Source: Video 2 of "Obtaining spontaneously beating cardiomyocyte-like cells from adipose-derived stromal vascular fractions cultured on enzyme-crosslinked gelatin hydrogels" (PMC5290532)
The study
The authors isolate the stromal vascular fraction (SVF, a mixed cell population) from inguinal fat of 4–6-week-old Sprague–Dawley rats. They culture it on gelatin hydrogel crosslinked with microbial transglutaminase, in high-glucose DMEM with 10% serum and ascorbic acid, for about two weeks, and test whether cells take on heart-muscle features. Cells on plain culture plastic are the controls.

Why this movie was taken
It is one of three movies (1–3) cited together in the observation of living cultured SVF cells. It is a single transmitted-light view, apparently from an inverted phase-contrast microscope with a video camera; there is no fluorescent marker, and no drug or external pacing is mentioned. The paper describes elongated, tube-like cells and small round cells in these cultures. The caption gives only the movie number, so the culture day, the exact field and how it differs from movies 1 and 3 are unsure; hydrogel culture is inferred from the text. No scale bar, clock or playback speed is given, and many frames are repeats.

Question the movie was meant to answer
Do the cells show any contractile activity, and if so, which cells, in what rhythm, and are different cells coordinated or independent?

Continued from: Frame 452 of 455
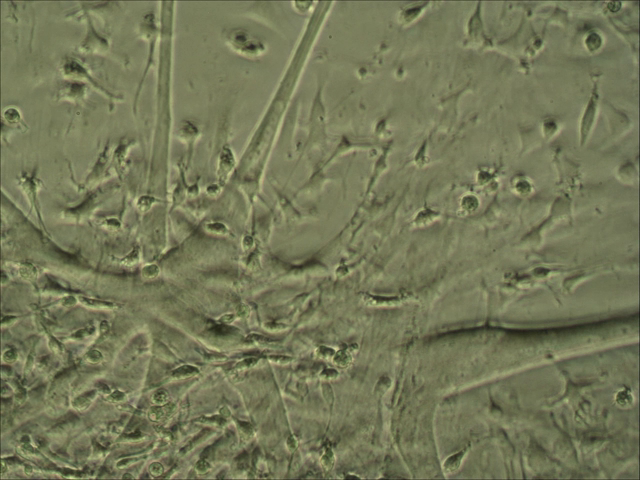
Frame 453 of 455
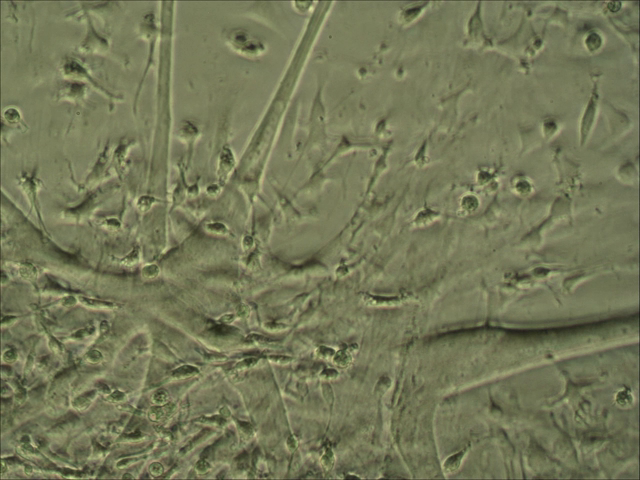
The culture does not visibly change over this single frame step. The spindle cell between the lower ends of the two tube-like cells stays crisp, the small round cell by the oblique tube's foot stays sharp, and the dark cell body and creases near the crowded layer keep the softer look they had at 452. The two frames are essentially one picture, so the stillness says nothing about whether the force on the support has settled.

The tissue is therefore last seen in its seventh outward phase, with the lower cells already past their sharpest point, and with only two frames left its return will probably not be seen. In this position the surrounding tissue lies shifted toward the oblique tube's foot, so it is probably the pulled rather than the relaxed state, though which cell drives it is not proven.

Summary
The fat-derived stromal cells form a mixed culture on a probably soft support, with two tube-like cells running out of a crowded layer. About a third of the field, the crowded layer and the cells around the oblique tube's foot, moves out and back repeatedly without pacing. The movement is largest between the lower ends of the tubes, about a tenth of a tube's width from end to end. The spindle cell there is newly sharp at frames 20, 82, 145, 207, 284, 370 and 433, and blurred at 49, 111, 193, 260, 322 and 404, with half-blurred pictures at 173, 245 and 346. Outlines and positions return each time, as expected of an elastic support pulled by a muscle-like cell.

The 455 frames contain only about 30 different whole pictures, five to 29 frames apart. The holds and abrupt switches are therefore repeats. The far-right cells change only slowly and do not follow the cycle, so refocusing of the microscope is a poor explanation.

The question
The movie supports spontaneous contraction. One steady apparent period of about 70 frames fits the positions well. It is probably not the true beat: the stage of the movement advances evenly from top to bottom of the image and not across it, through gel, stroma and oblique tube alike. That is what a camera reading line by line records from a beat nearly as fast as its pictures. The true beat may then be near one per camera picture, roughly 4.5–5 file frames, or faster; with unknown playback speed it has no rate.

The oblique tube is the leading candidate for the motor. Tissue on its left and below shifts along the tube's axis toward its foot when the spindle is crisp, so this is probably the pulled state. Stroma beside the tube's upper shaft and on the far right hardly moves, and the upright tube's shaft stays put. This implies shortening of about 1% of the visible tube, inferred from the tissue because the tube has no steady marks to follow. Contraction of mouse fat-derived cells that have become tube-like is known to run along their long axis (PMC7810870). Allowing for line-by-line recording, the moving tissue shares one stage of one rhythm. Mechanical pull alone could do this, so electrical coupling is not shown, and no second independently beating cell is found.

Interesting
The lower cells always run ahead of the spindle, and the spindle ahead of the small round cell by the oblique tube's foot. I read this as tilting, lag or two motors; line-by-line recording explains it more simply. Confidence is moderate, because a straight wave sweeping down the field would look the same. Rotating the dish or camera by 90 degrees, or filming at 100 frames per second with a global shutter, would separate them and give the true rate.

The oblique tube contains a row of small bodies, clearest at 178 and intermittently visible later. They could be nuclei of a fused myotube, or vacuoles. Confidence is low; nuclear dye with α-actinin and troponin staining would tell, and calcium imaging would show whether the tube is active.

Fine creases near the dark cell body come and go with the cycle, clear at 284, 346 and 441 and fainter at 308 and 452. They could be traction wrinkles appearing as the matrix is pulled, or fibres passing through focus. Confidence is low; traction-force microscopy with beads in the gel, with and without blebbistatin, would test this and locate the motor.

